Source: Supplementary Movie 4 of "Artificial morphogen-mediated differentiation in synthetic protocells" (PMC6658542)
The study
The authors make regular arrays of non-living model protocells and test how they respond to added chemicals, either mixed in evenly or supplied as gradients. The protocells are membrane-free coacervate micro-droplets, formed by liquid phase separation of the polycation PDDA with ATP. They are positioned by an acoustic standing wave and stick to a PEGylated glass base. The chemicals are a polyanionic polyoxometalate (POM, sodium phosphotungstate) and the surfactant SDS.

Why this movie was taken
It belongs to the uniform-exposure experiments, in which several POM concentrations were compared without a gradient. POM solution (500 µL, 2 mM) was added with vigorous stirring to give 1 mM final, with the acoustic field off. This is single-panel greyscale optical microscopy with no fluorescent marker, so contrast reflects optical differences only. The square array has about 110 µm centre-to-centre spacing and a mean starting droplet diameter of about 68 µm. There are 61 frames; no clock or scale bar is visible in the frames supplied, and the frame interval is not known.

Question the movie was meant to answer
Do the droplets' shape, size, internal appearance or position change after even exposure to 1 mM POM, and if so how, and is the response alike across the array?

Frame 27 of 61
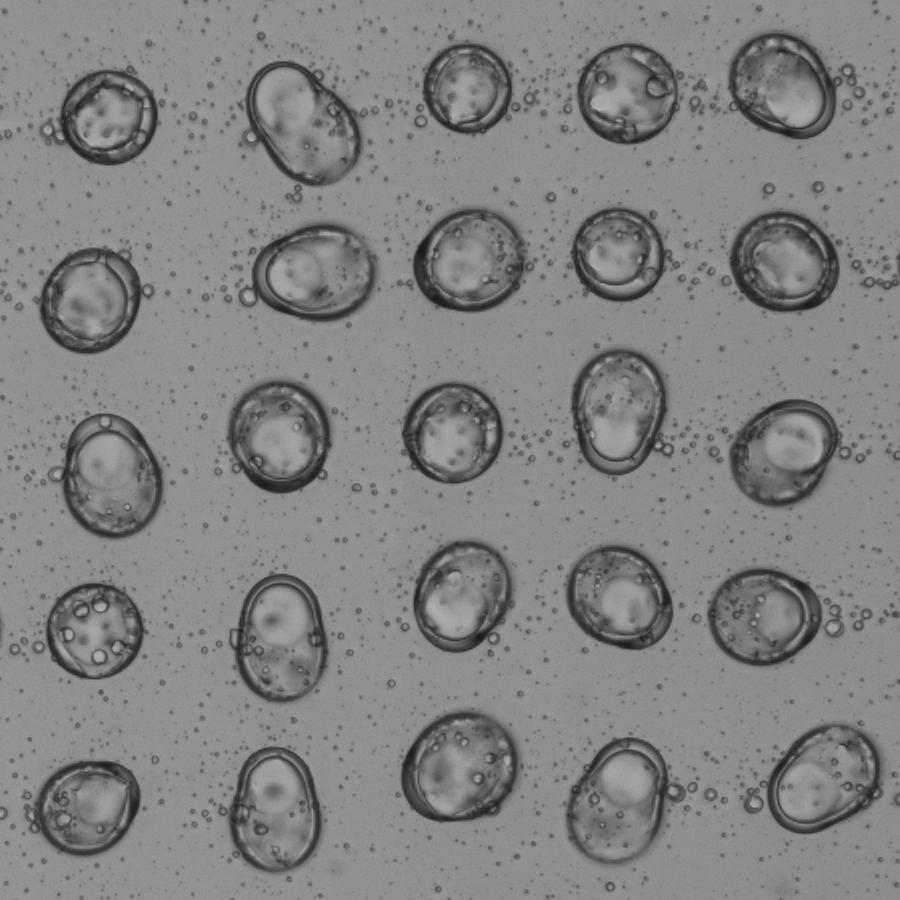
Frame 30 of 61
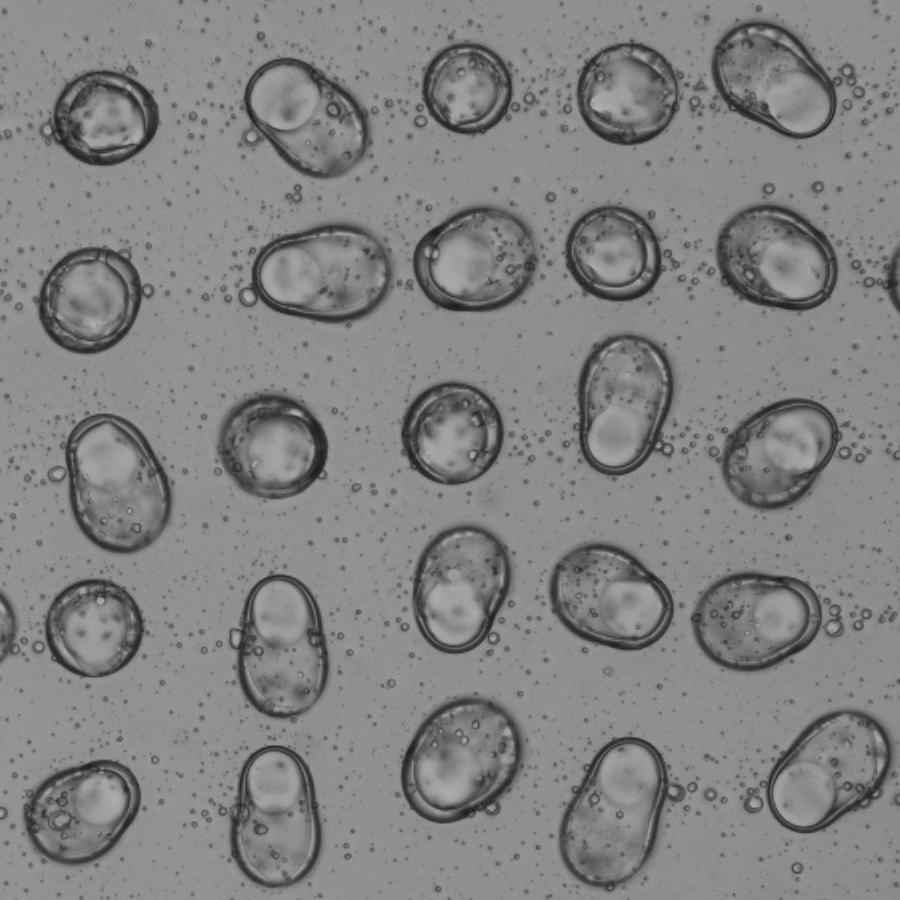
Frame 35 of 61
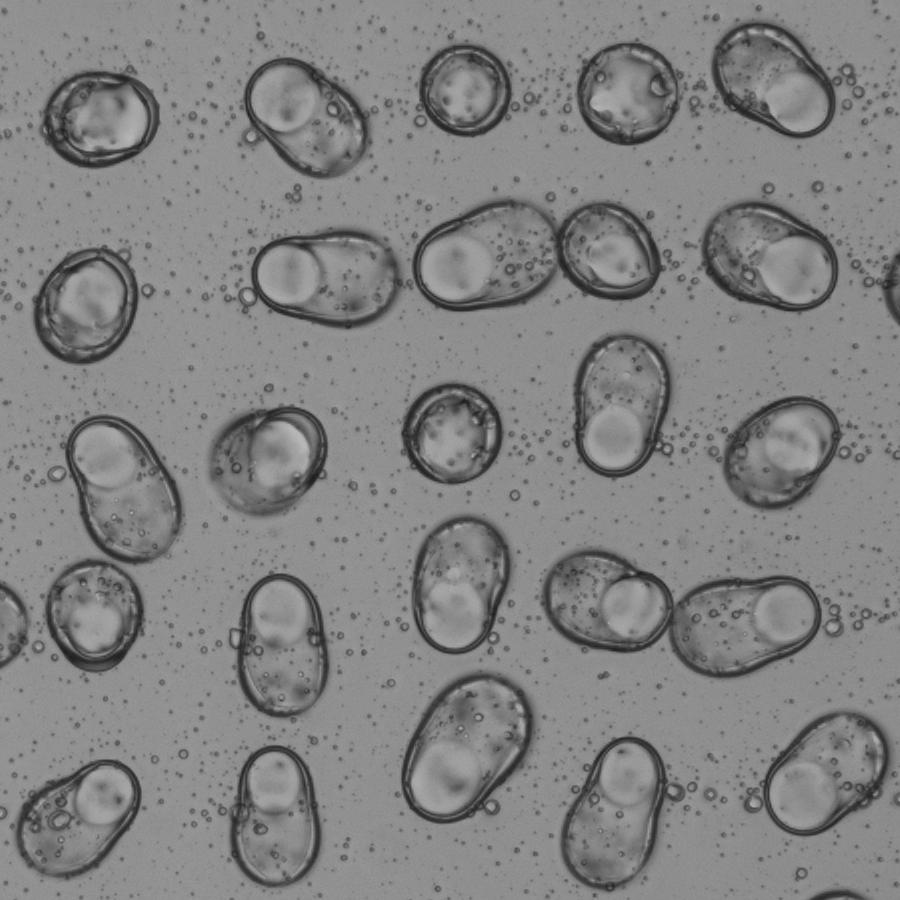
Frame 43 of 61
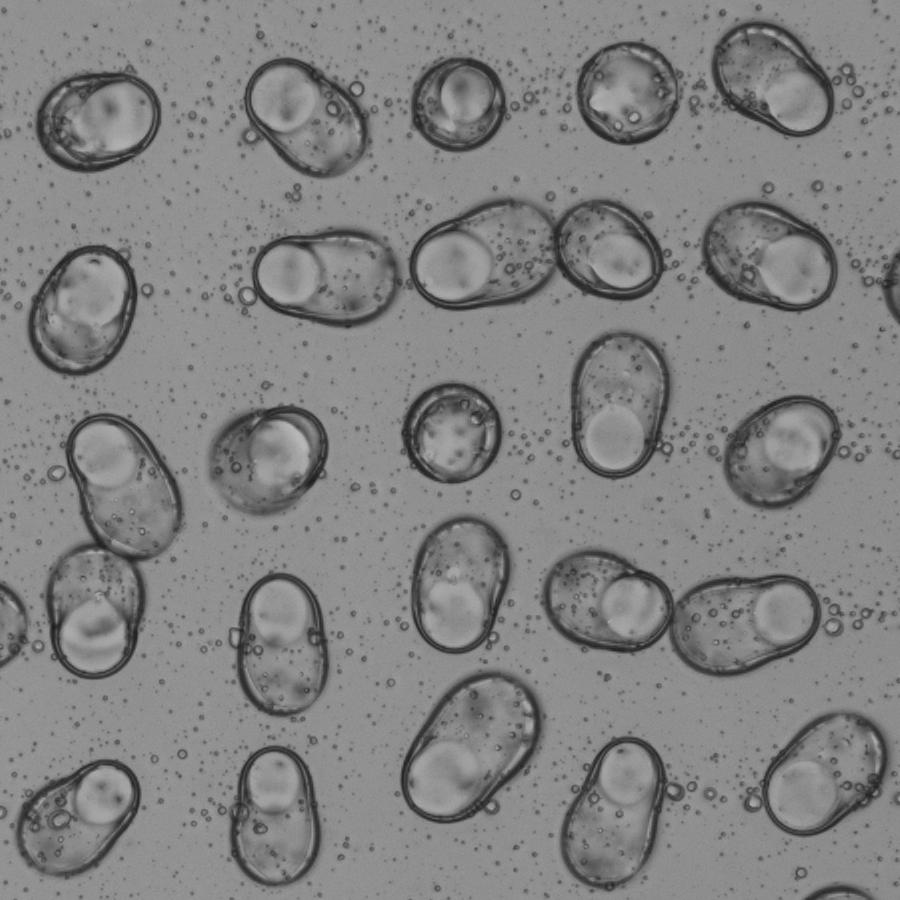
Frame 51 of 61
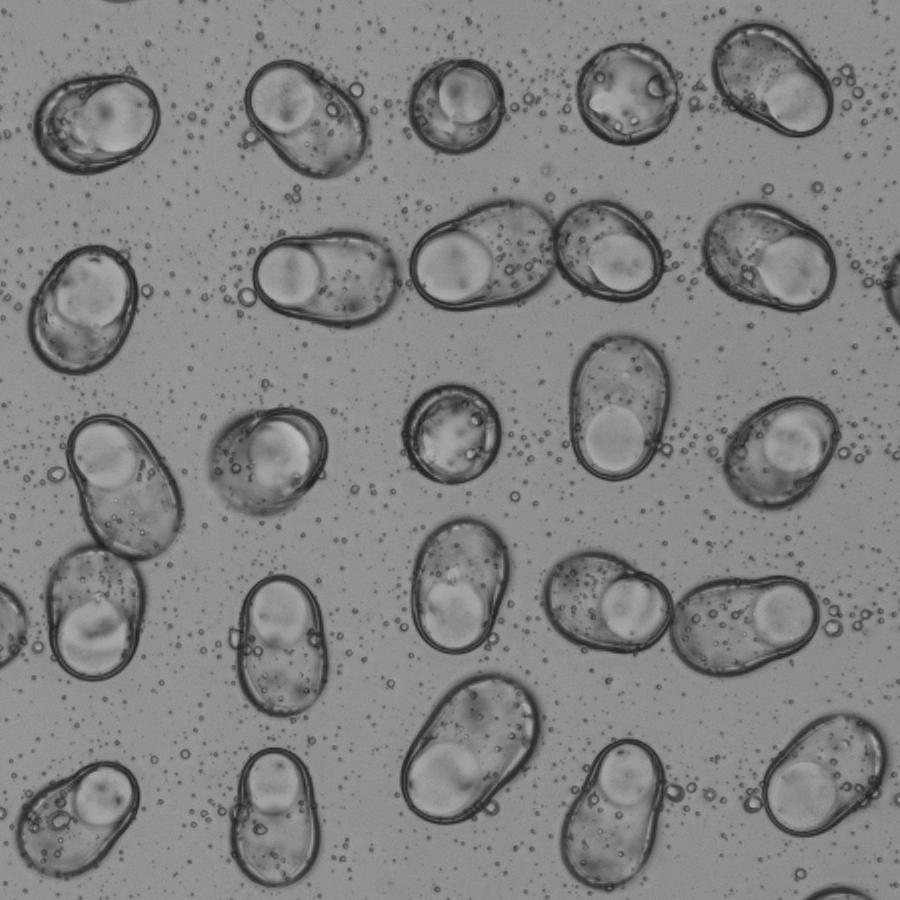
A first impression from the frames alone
Vesicles may sprout from the glass-facing base, lift their old shell and tip over. Seen: the pale disc lies within the original footprint, the speckled body overhangs satellites and can blur, directions vary between neighbours, and two vesicles show a disc with little sideways lengthening (one with a blurred body, one with the disc near the centre of a still-round outline). Inference: glass contact shields the base from POM and leaves a weak patch there; coacervate and cavity push through it, raising the older shell, which then leans in a chance direction. This would unite the disc, the random directions, the swing of one body around its clear end and the apparently weak responders, which could be growing nearly end-on. Projected length would then understate growth and mix it with tilt.

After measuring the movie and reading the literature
Balloon vesicles rise from glass, then topple
Model protocells stuck to glass become balloons by growing upward and leaning or falling over with one end still anchored, which the source paper already reports; that they sprout through a weak spot at the glass fits the pictures but was not tested.

No test here shows what happens at the glass itself: there is no side view, no marker of old and new wall, and no measure of POM under the droplets. The proposed cause, a base shielded from POM, remains a guess.

What the movie shows is clear. Droplets fill with water cavities, become single-cavity vesicles, and most turn into balloons with a clear disc at one end and a speckled body at the other. Of 25 vesicles, 23 shifted to one side, with no significant shared direction. By eye, the discs lie within the original footprints; automatic fits were unreliable. Small droplets on the glass stay visible in place under bodies that have grown over them: correlation 0.42 at the expected shift, at most 0.12 elsewhere. Before reaction both ends are equally sharp; at the end the far end is softer in 23 of 23. Against a simple tilt reading, body sides are soft as well, and tips are softer than sides in only 19 of 23, so a wide body lying on the glass could give part of the blur. One vesicle swings around its disc, and one opens its disc while still round.

The best reading is upward growth from an anchored base, then a lean or fall. Balloons recur in 2 of 4 other movies opened and are absent from the two at 2 mM and 0.5 mM.

The source paper already says this: vertical growth, then collapse onto the substrate, because osmotic pressure is too weak to overcome adhesion, citing this movie. It draws the balloon standing upright. Its suspended droplets stayed spherical, so one of the first reader's refuting tests was done and did not refute the idea.

What is left is how the base behaves. One time series shows a narrower bulb appearing beneath the old outline at a fixed edge. One published fluorescence image has a step at the neck, and Supplementary Figure 10 shows the ATP label brightest around the disc in most elongated vesicles, a point its caption leaves unmentioned. Label position shows where coacervate gathers, not that the wall opened there. I give base opening about 50% and POM shielding about 30%.

In one gradient movie, 58 scored vesicles leaned on average away from the injection side. Flow and incomplete scoring, 378 of 639 droplets, may explain it. Time-lapse z-stacks with labelled old membrane would decide the mechanism.

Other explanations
The first percentages are for each rival as a full account; they overlap in part with the best explanation.
1. Authors' account: adhesion holds the base and weak osmotic pressure cannot detach it, so the vesicle stretches upward with no base opening. About 40%. For: dose dependence, suspension control. Against: does not directly explain the neck step or label-rich disc end.
2. Rupture at a random point on the side or contact line, with sideways growth from the start. About 10-15%. For: dark crescents begin at one rim. Against: R3C2 swings about its disc, R1C3 opens its disc with a round outline.
3. Late blur only reflects a wide body with a high equator lying on the glass. About 40% for the blur alone. For: body sides are soft too and tip is softer than sides in only 19/23. Against: similar-radius Movie 1 vesicles are sharp (30.6), though focus may differ. It would not remove the overhang.
4. Main-movie drift or flow. Under 5%: glass droplets stay in register and neighbours lean different ways.

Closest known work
PMC6658542 (source, opened): same vertical growth, collapse and dependence on adhesion. Left as new: only the untested base-opening/POM-shielding cause, and unremarked details (neck step, label at the disc end, swing, end-on cases, lean bias in a gradient).
PMC9910039 (same group's review, opened at keywords): both spherical and elongated forms on glass depending on POM; no base mechanism in passages read.
PMC6941959 (Ru-POM vesicles in arrays, opened at keywords): osmotic swelling; no balloon mechanism in passages read.
PMC12462236 (coacervate vesicle review, opened at keywords): POM vesicle formation; no toppling in passages read.
PMC8706551 (lipid vesicle budding and adhesion), PMC12423651 and PMC10100542 (chemical garden osmotic fracture and balloons): listed by searches only, not opened; leads, not tests.

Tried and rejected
Two automatic disc detectors were unreliable; their counts are not used. First Movie 6 analysis gave no output. Pre-lean darkness as a sign of vertical growth: not specific, round vesicles are dark too. Late blur as proof of lasting tilt: rejected, because body sides are soft too. Movie 6 scoring covered only 378 of 639 droplets and called 63 elongated, well below the authors' 74%, so it is a selected sample.

